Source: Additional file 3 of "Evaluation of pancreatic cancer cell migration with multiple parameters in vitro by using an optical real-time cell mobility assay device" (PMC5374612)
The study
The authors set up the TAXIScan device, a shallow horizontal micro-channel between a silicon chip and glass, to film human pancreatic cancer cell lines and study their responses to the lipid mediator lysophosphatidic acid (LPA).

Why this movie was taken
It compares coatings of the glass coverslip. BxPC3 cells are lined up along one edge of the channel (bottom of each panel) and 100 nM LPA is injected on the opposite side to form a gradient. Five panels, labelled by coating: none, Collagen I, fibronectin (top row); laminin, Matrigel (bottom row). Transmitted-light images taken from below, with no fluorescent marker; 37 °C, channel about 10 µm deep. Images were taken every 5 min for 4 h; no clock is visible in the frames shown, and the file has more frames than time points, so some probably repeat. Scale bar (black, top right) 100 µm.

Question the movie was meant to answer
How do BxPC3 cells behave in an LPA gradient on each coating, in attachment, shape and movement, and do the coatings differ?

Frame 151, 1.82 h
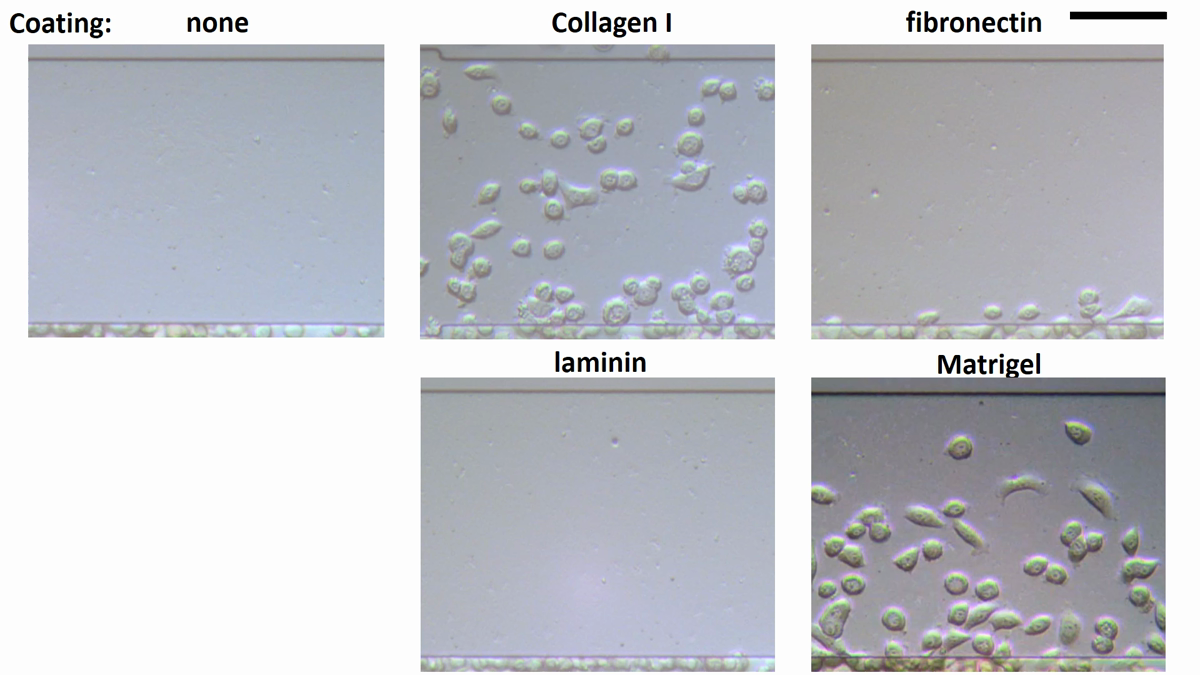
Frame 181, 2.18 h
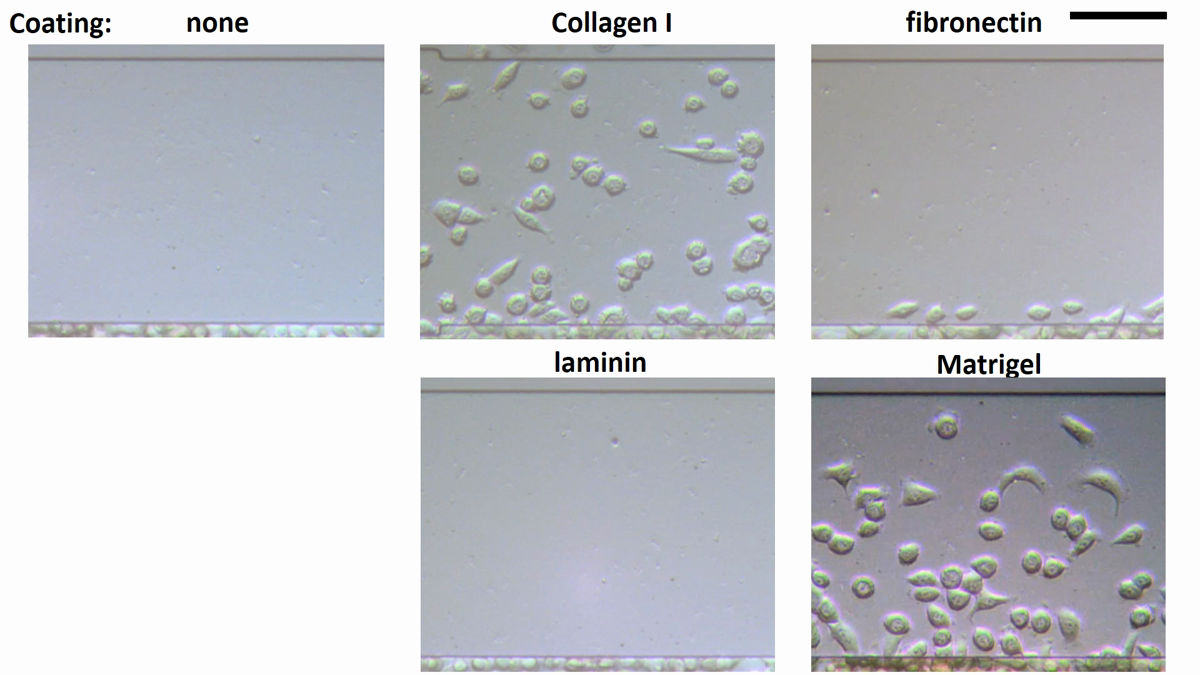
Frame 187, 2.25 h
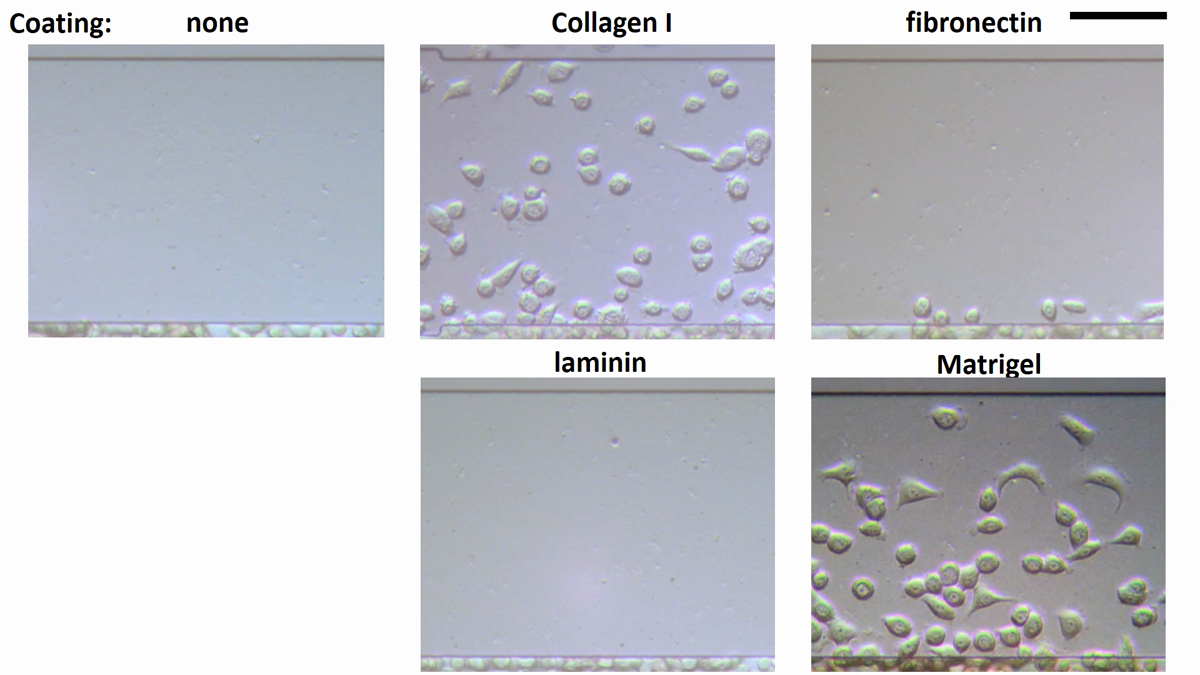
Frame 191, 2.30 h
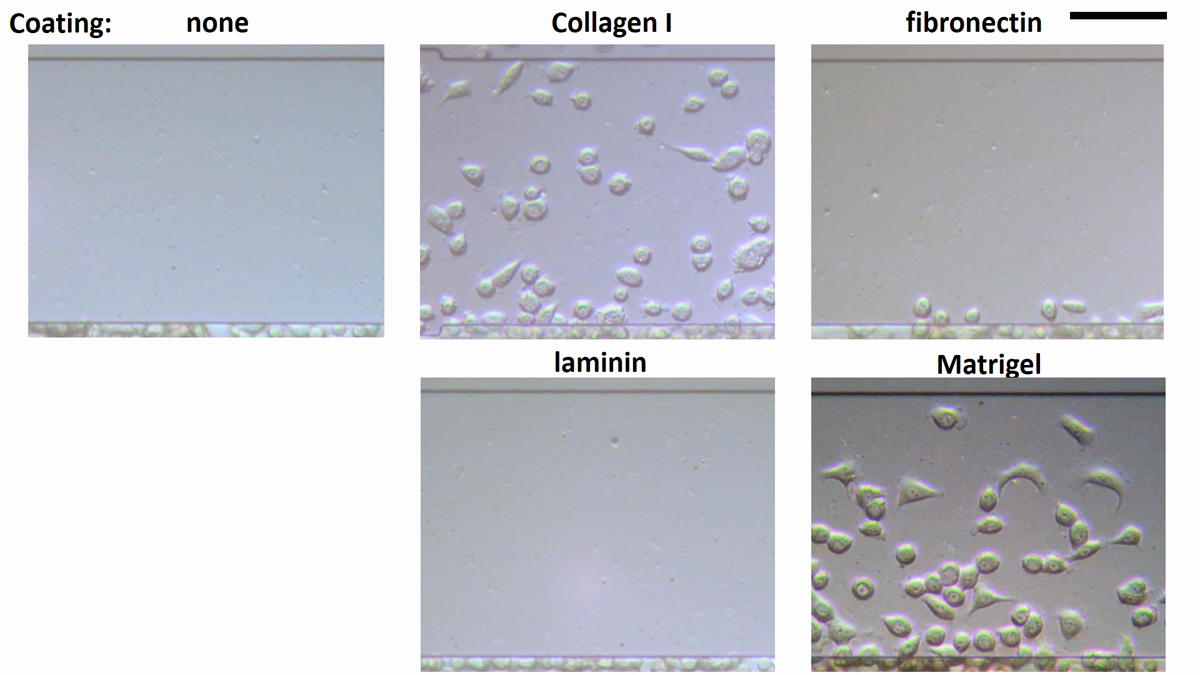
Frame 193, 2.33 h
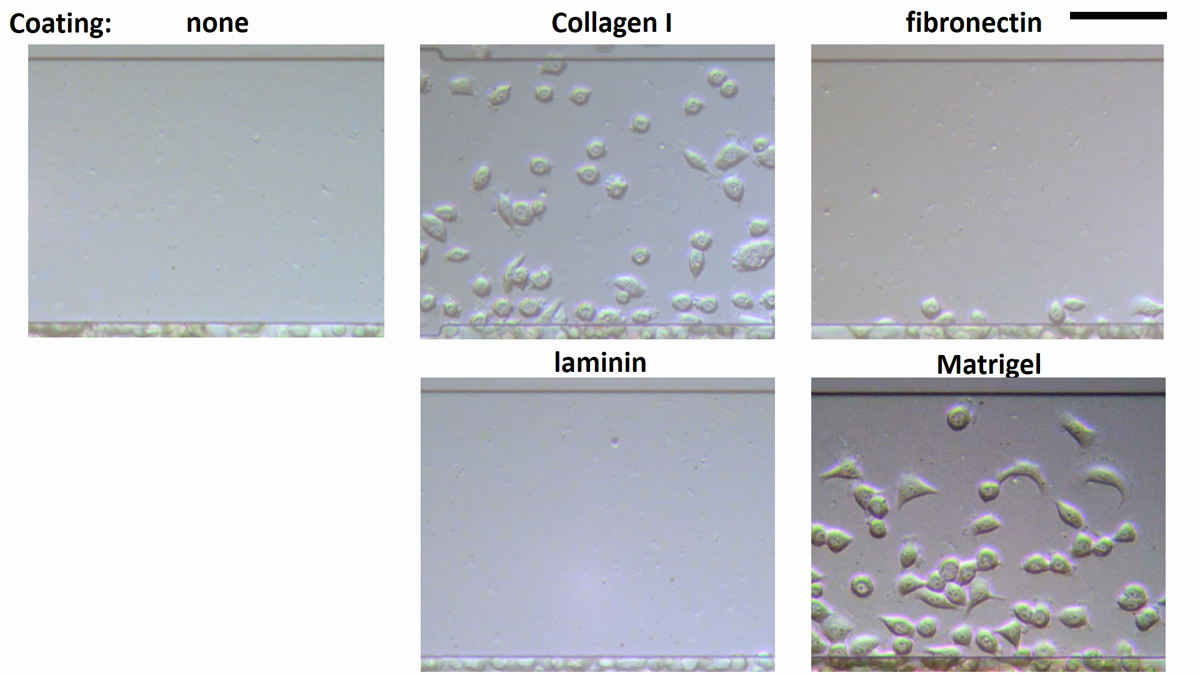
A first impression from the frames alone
Net advance fades on both permissive coatings while cells keep moving. From the notes' tracking: average advance falls from nearly 2 and 1.5 µm/min before 0.80 h to about zero from 2.2 h on both coatings, while bodies still shift more than 1 µm/min. Shared timing suggests a cause outside the coating: a flattened LPA gradient, LPA breakdown by the cells, receptor desensitisation or loss of polarity through contacts. Loss of leaders past the far edge could also bias the averages, at least on collagen I.

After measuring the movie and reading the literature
Cancer cells lose direction before they stop moving
Pancreatic cancer cells first march almost straight towards a lipid attractant, but within about two hours they mostly wander with little or no direction; why this happens was not tested.

What caused the change is not shown: LPA was never imaged, renewed or replaced, and the one test possible here, leaders against followers, came out ambiguous.

What is shown is firm. BxPC3 cells leave the start line and climb almost straight. Of cells followed from the first 35 min to beyond 160 min, 11 of 11 on collagen I and 13 of 13 on Matrigel advanced more slowly after two hours, 23 of 24 at less than half their first-hour rate; median index fell from 0.95 to 0.06 and 0.90 to 0.23. Population averages agree, as does patch matching without cell linking. Sideways movement does not decline, so direction is lost more than motion. Two corrections: the file freezes from frame 307, so listed hours run early, and Matrigel keeps a weak bias.

Drift, frozen frames, crowding and loss of leaders do not explain it: debris is nearly still, isolated cells fade too, and the same cells slow.

The fade recurs in the other movies, but not at a fixed time. In the dose movie the last-hour index rises from 0 at 1 nM to 0.32 at 100 nM and 0.56 at 10 µM, with one field per dose; without LPA bias is never strong. Against a simple dose rule, another 1 µM panel drops to 0.22.

Removal of LPA by the cells is my leading reading, at about 40%. Between 60 and 120 min cells with open space ahead advance faster than those behind others on both coatings, as attractant breakdown predicts. But the leaders were already faster on entry, the gap among early entrants is not significant on Matrigel, and after two hours leaders and followers lose bias alike; within single cells the number of cells ahead has no effect. Desensitisation (about 30%) fits that common ending and the transient phospho-Akt of Fig 4e, though not the longer bias at higher dose. A leak or mixing (about 15%) cannot be excluded.

The paper draws late slowing in the traces of Figs 1b and 2a but plots only per-cell averages and calls the gradient stable. Attractant breakdown that distorts imposed gradients is published, as is LPA consumption by pancreatic cancer cells. What remains is a time course for one cell line and device, useful as a warning about four-hour averages. Re-injecting LPA at 2.5 h, a non-hydrolysable analogue, varied cell number and a tracer would decide.

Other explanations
RECEPTOR OR PATHWAY DESENSITISATION, about 30%. For: all cells, including leaders near the source, lose bias by about 120-150 min; phospho-Akt after uniform LPA peaks at 2-5 min and is weak by 120-240 min (Fig 4e); LPAR1 internalises within minutes. Against: longer bias at higher dose in the one dose series. The blot itself cannot separate desensitisation from LPA breakdown.

PASSIVE FLATTENING, LEAK OR MIXING, about 15%. A diffusion estimate for a 1000 x 8 x 260 µm channel between microlitre wells gives tens of hours (my inference), so a leak or injection flow would be needed; it would explain the simultaneous end and the variation between experiments. No tracer was imaged.

FAST CELLS LEAVE FIRST (population sorting): supported as the cause of much of the leader/follower gap, but cannot explain why 24 of 24 followed cells slow.

EDGE SPILL OR CONTACT REPULSION, about 10% as main cause. For: early drift without LPA is 0.57 µm/min in the first 30 min. Against: index without LPA is 0.29 versus 0.82-0.87, and Ki16425 at 5 µM cuts hour-2 index to 0.10.

CROWDING, under 5%: isolated cells fade equally; neighbour coefficient 0.02-0.04, within about 1.3 SD of zero where read.

FROZEN FRAMES, DRIFT, LOSS OF LEADERS: rejected as causes.

SERUM on the cell side (cells in culture medium, LPA in serum-free buffer): untested.

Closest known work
Nearest: PMC4794234 (passages read): attractant breakdown yields directed leaders and undirected followers and makes externally imposed gradients non-linear (Dictyostelium, simulation). Same general pattern; different organism and attractant.
PMC6863394 (passages read): mouse pancreatic cancer (KPC) cells consume LPA, steer by self-generated gradients through LPAR1. Same disease and ligand; different cells, consumption over 60 h, no decay of bias found in the passages read.
PMC4196730 (passages read): melanoma cells deplete LPA; their chemotactic index stayed high for a sustained period in a serum gradient, which contrasts with this fade.
PMC5665449 and PMC13061319 (abstracts only): LPP3 breaks down LPA; macrophages deplete C5a.
Left as new: only the time course, i.e. that bias of BxPC3 in this TAXIScan LPA gradient lasts about 2 h at 100 nM in this movie and is hidden in whole-track averages.

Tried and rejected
Texture segmentation merged crowded cells. Colour-based detection failed on the grey panels of MOESM4, so patch matching was used there. Edge phase correlation gave a meaningless sideways drift; debris matching replaced it (some debris templates were disturbed by passing cells). Within-cell regression could not separate time from height. The 'panc' region in a check was mis-cropped across two panels and is discarded. The test for MOESM5 being a crop of MOESM4 was inconclusive. Withdrawn from the first version: 'followers before leaders' as evidence of a fading cue, since leaders were faster from entry. Tracks contain some identity swaps in clusters.

